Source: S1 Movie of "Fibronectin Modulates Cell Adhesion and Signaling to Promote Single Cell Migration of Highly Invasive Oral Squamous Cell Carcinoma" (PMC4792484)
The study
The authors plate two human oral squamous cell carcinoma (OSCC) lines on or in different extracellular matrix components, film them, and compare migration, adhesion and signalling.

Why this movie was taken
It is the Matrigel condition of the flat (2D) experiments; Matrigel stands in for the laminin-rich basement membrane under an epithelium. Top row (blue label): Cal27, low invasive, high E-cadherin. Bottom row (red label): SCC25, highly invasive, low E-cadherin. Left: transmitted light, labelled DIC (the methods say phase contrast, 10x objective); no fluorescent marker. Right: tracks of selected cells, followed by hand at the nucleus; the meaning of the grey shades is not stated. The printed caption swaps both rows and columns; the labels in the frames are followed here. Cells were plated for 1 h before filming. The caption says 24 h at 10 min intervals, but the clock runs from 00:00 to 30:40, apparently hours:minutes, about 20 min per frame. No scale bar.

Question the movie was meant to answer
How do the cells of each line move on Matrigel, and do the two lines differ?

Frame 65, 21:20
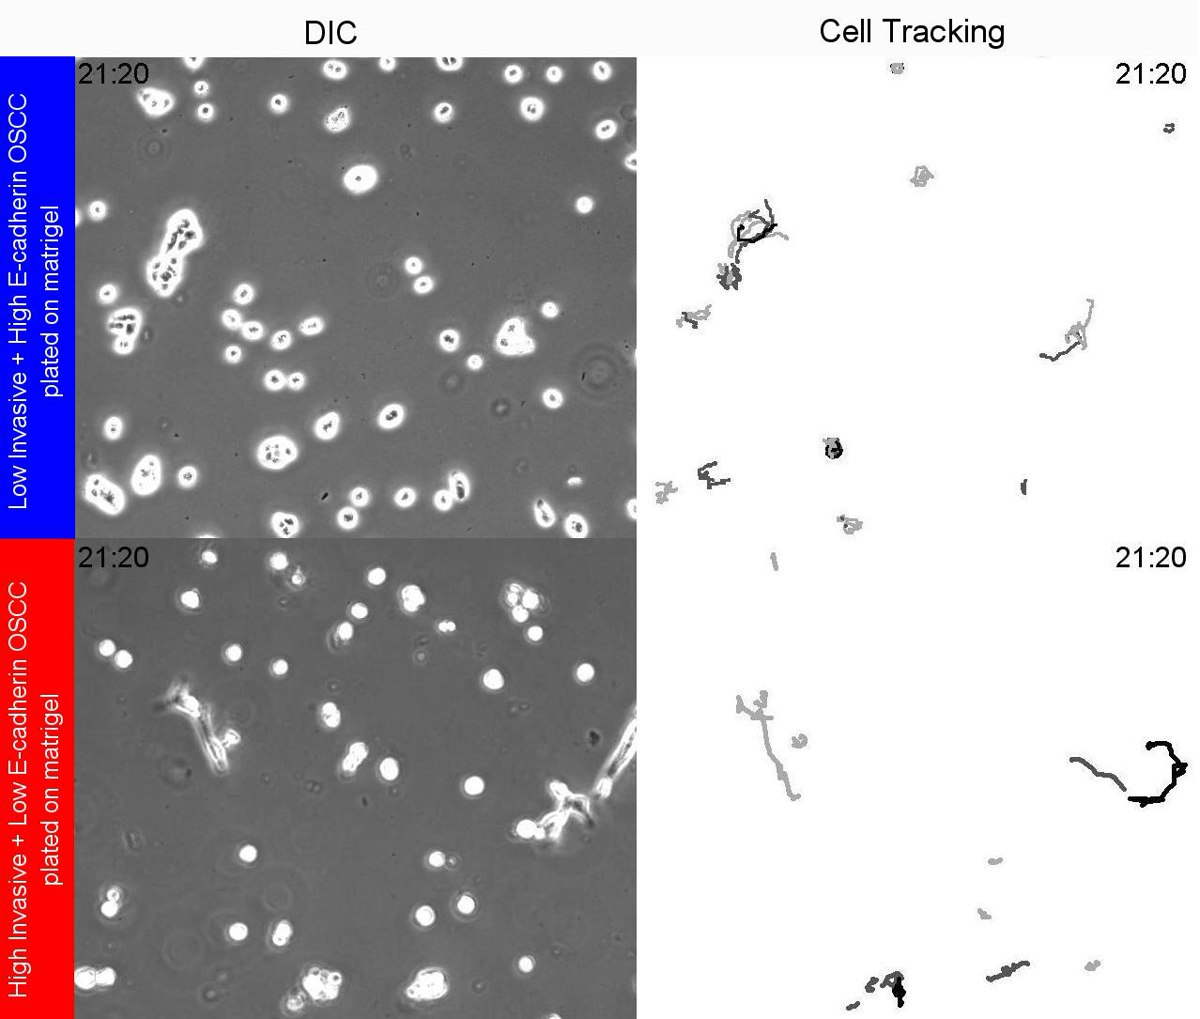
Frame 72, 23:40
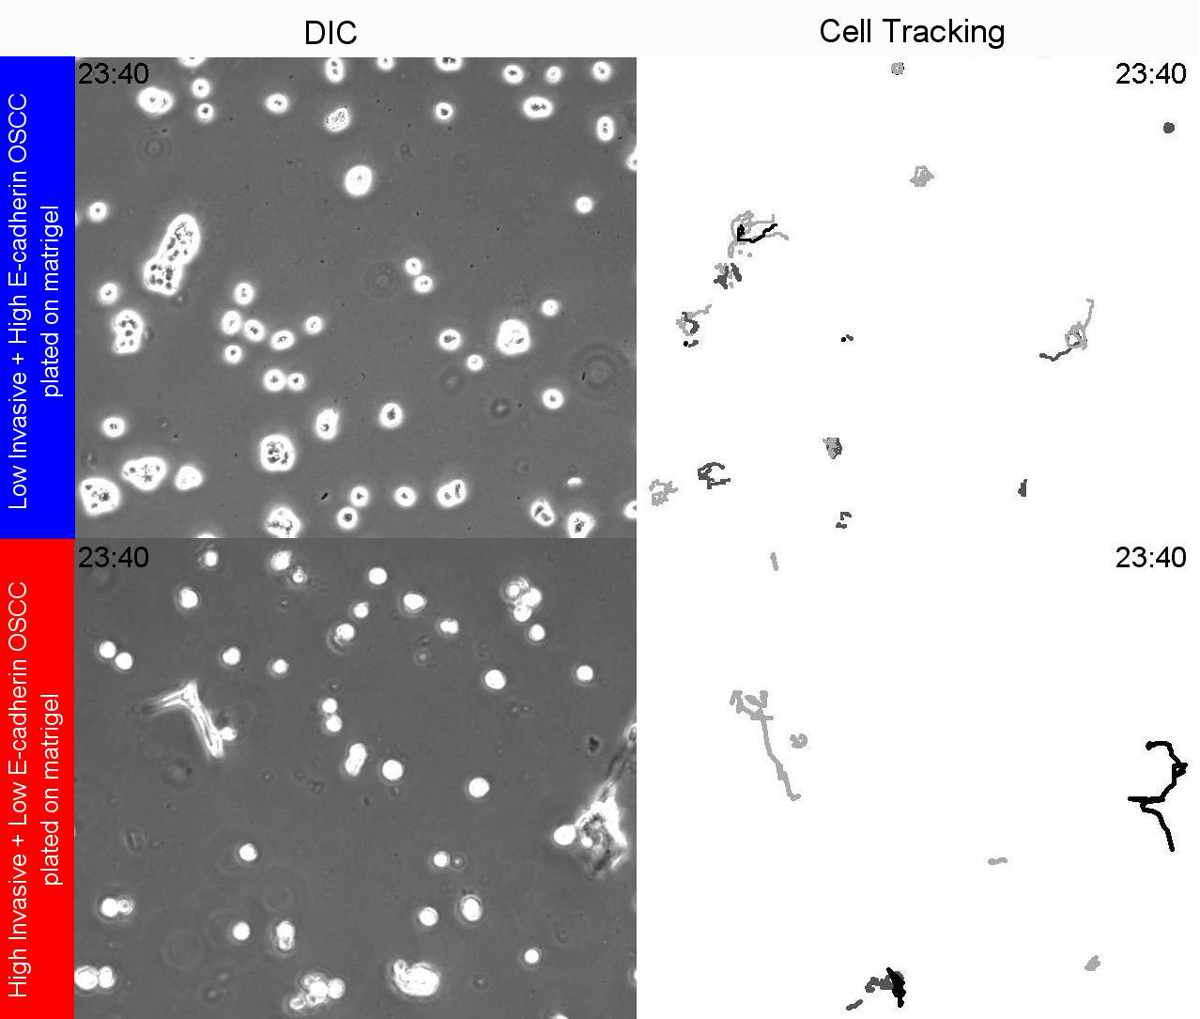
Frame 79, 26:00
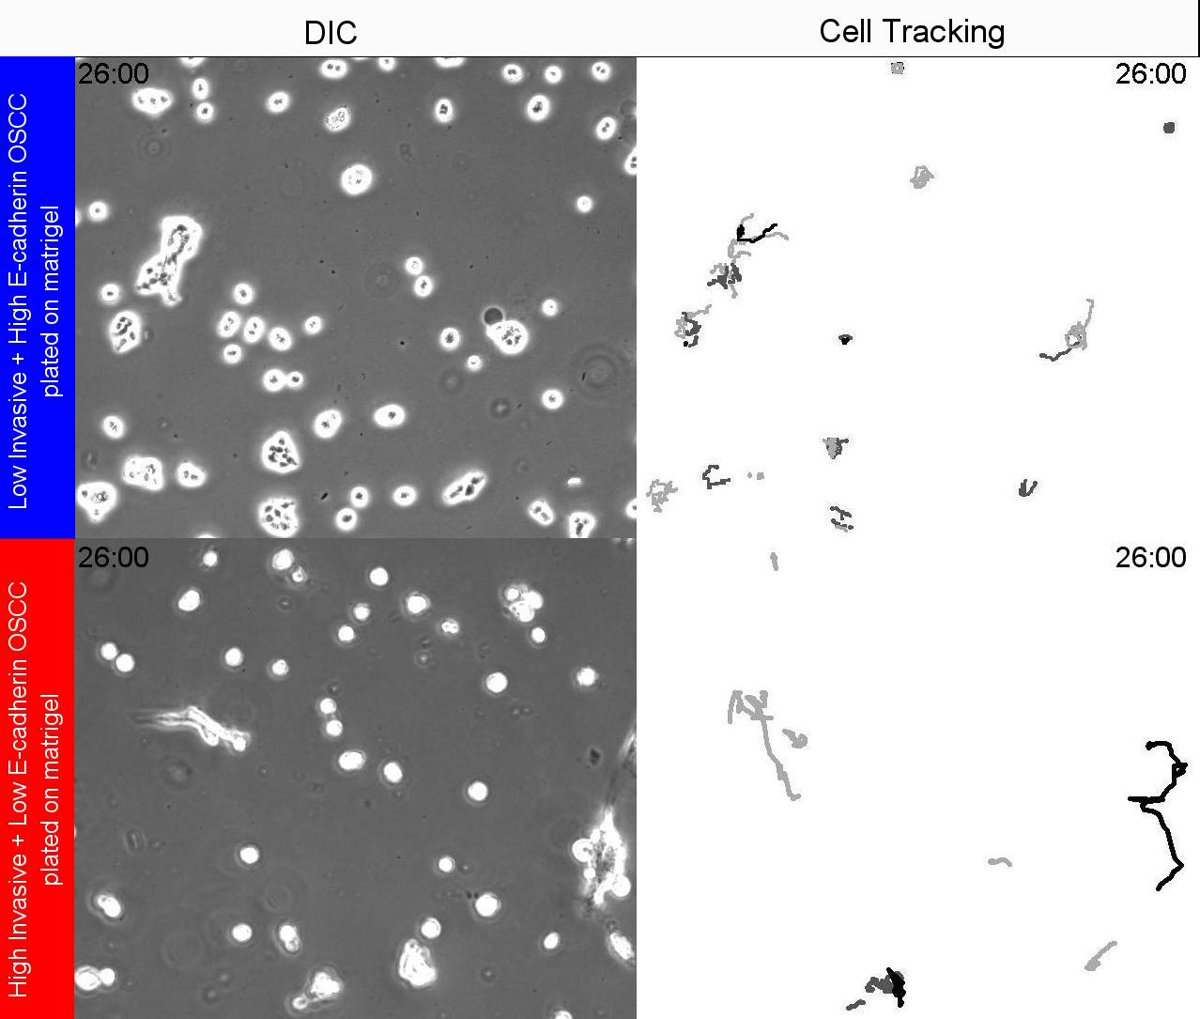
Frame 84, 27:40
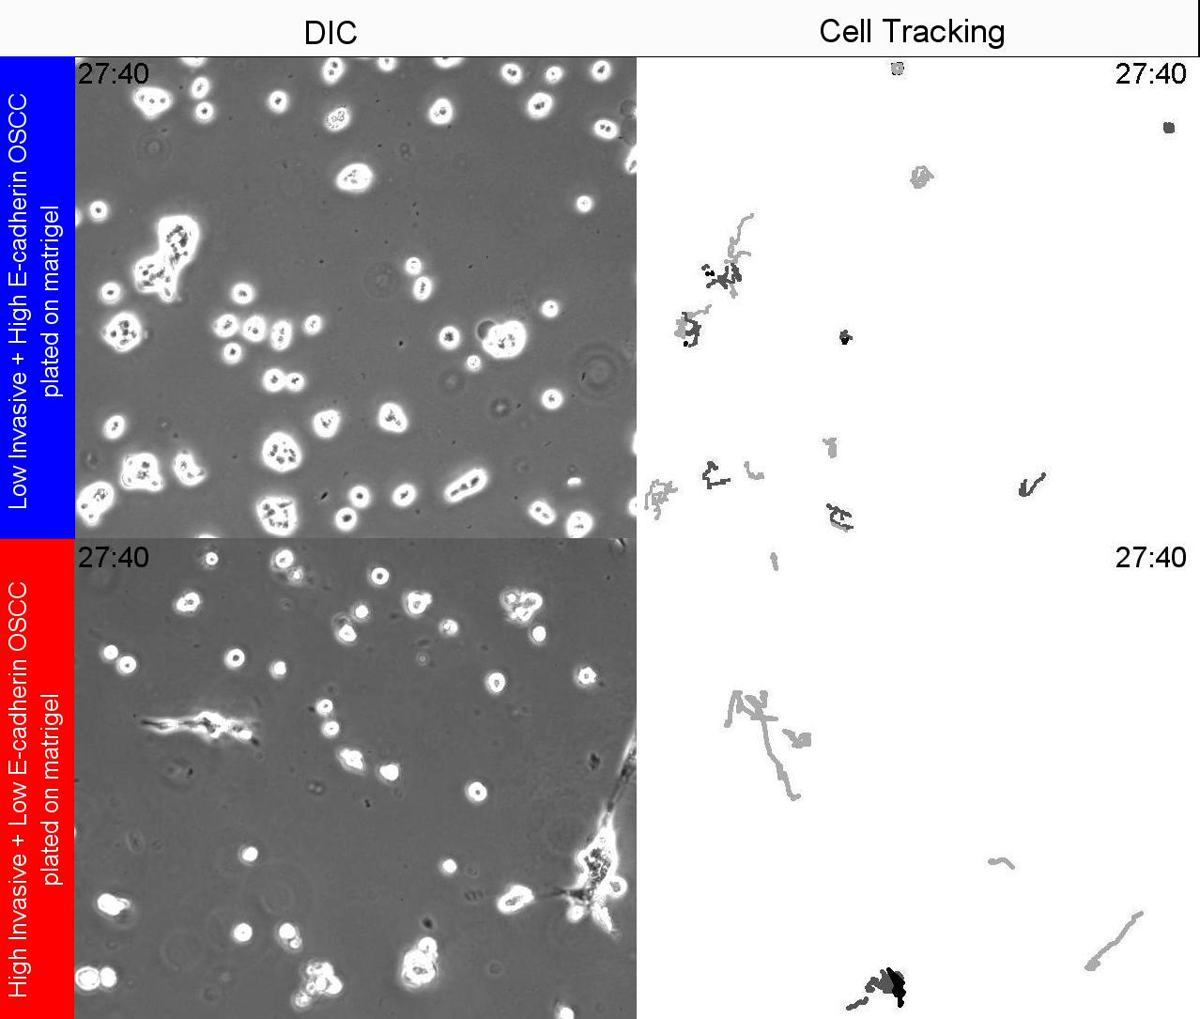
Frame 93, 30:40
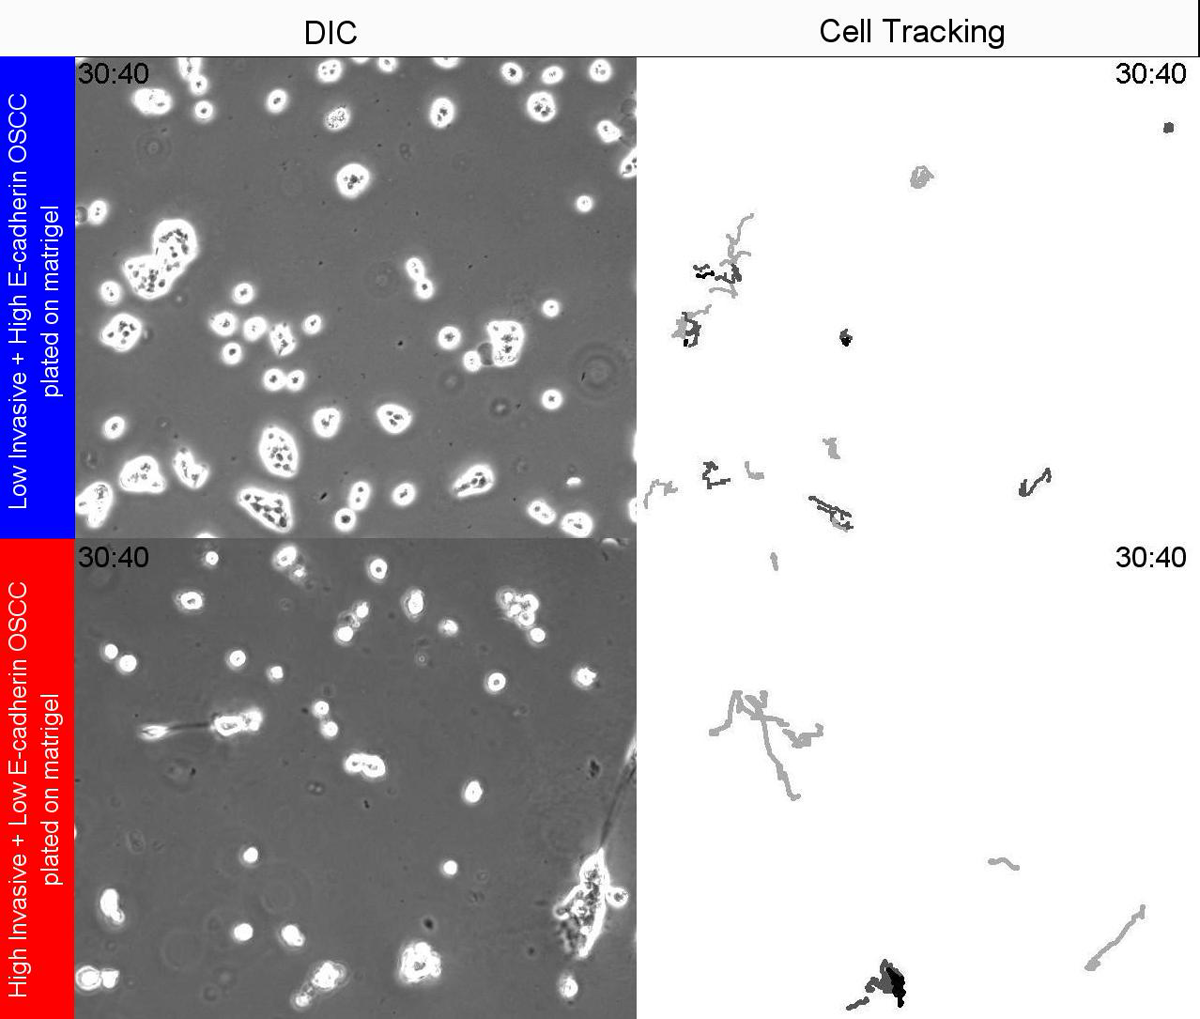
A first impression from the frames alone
A long-quiet round SCC25 cell becomes polarised toward the contractile mass before visible contact, then is captured. Seen: the cell stretches toward the mass from about 26:20, a thin dark process spans the gap by 27:40, contact follows by about 28:40, and the cell becomes an arm that is drawn in by 30:40. Another cell had joined the base just before. Most round cells elsewhere stay round. Inference: matrix strain, a thin process or a secreted cue could switch a resting cell into the elongated state, which would make recruitment self-reinforcing. The order of process and elongation is uncertain because focus changes just before 27:40.

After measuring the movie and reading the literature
Contracting cell clump drags gel, neighbours join it
As a clump of oral cancer cells contracts on a soft gel, nearby specks and round cells slide toward it, and one round two-cell body (with a second, weaker case) turns and stretches toward the clump before any visible contact and is then drawn in.

The causal claim, that strain switches a resting cell into a polarised one, cannot be tested in this movie, and no other movie of the paper uses Matrigel. What can be counted is modest: of 8 round SCC25 bodies within 260 px of the mass, one stretched clearly toward it before visible contact, a second did so mildly, and six did not.

The clear case is real, with corrections. The clock runs over 21 identical frames (44-64), so times given after that are about 6 h 40 min too late. The 'cell' is a compact body formed from two cells touching at frame 1. It was not quiet: it was elongated in 5 of 48 earlier frames, twice in nearly the final direction without capture. At frames 80-83 it is elongated in all four frames, within 14 deg of the mass, with a gap of 80 falling to 35 px.

The order of process and stretching is partly resolved. Dark material on the mass side advances over frames 82-84, starting before the focus step, after the body has stretched. No line crosses the gap above control at frames 78-81. Against this, the gap is more textured than control areas, a diffuse dark zone lies ahead of the mass from frame 76, and the plain process at frame 84 is seen in a different focus. A hidden earlier contact remains a serious rival.

The strongest measurement concerns the surroundings. At frames 65-73, before either body stretched, 8 of 8 round bodies in range moved toward the mass; at frames 12-20 only 4 of 10 did. Of 7 small features, 4 moved clearly inward, one slightly, and two near the mass hardly at all. Gel drag is the likely reading, but without embedded beads it is an inference, and the still specks may lie below the gel or count against it. The first captured body slid while round and exceeded aspect ratio 1.4 only at contact.

So strain was probably present at the right time and place. It was not sufficient: most dragged bodies did not turn. The two that joined were the nearest two, which fits strain, a secreted cue or contact. Self-reinforcing recruitment is not shown.

The paper reports only collective migration and mean speed on Matrigel; its schematic omits Matrigel. Tumour cells moving into aggregates in Matrigel with projections from both sides, and Matrigel dragged inward as cancer cells gather, are published. This is a small new example in an oral carcinoma line.

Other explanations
1. Early contact through a thin or out-of-focus process: about 35%. For: diffuse dark zone ahead of the mass from frame 76; gap texture twice control; process plain once focus changes. Against: no line above control at 78-81; visible process starts at the mass.
2. Spontaneous shape change of a two-cell body with chance alignment: about 20%. For: C elongated in 5 of 48 earlier frames, twice in nearly this direction; 13 of 43 SCC25 tracks meet an elongation threshold, with no consistent direction to the nearest neighbour. Against: four consecutive aligned frames with steady approach.
3. Secreted cue: about 15%. Untestable here; would not move inert particles.
4. Drift, focus or splice artefact: not the main cause. Whole-field shifts are at most 0.5 px per frame, two specks stay put, stretching precedes the focus step. Clock labels are affected.
5. Debris carried by fluid instead of gel motion: about 15% for the particle movement. The round bodies moving the same way argue against it, but no beads were embedded. The two still specks near the mass are either below the gel (inference) or evidence against gel motion.

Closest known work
Nearest: PMC5338862 (opened at passages): melanoma cells in 3D Matrigel; single cells move in a directed way into cells and aggregates; tapering projections from both sides meet and contract; one aggregate began moving before cable formation. Left as new: an oral carcinoma line on a Matrigel surface, and particle movement toward the mass measured before stretching.
PMC8678614 (opened): breast cancer cells aggregate while beads show Matrigel pulled to the centre. Covers gel dragging and gathering; differs in coculture and scale, no single-body turn found in passages read.
PMC4366230 (opened): filopodial contact induces a probe cell, then a cable contracts. Contact comes first.
PMC9424768 (opened): smooth muscle cells on Matrigel plus collagen attract at a distance through actomyosin traction.
PMC6834294 (opened): A431 carcinoma contractility tears and flows Matrigel.
PMC8077938 (opened): model of attraction through compliant gels.
PMC11118126 (abstract only): similar smooth muscle work.

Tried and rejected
Template tracks that jumped to cells were discarded and re-measured. The last position of the nearest bright particle (frame 78) overlaps the mass and is not used. The backward track of the radius-152 particle is weak early on. The automatic elongation detector missed B, which jumps at contact; B was checked separately. Cal27 gave 2 threshold events in 38 tracks and was not pursued as a control. S5 was seen only as contact sheets. An earlier claim in this session that B clearly repeats the turn was narrowed after a check.

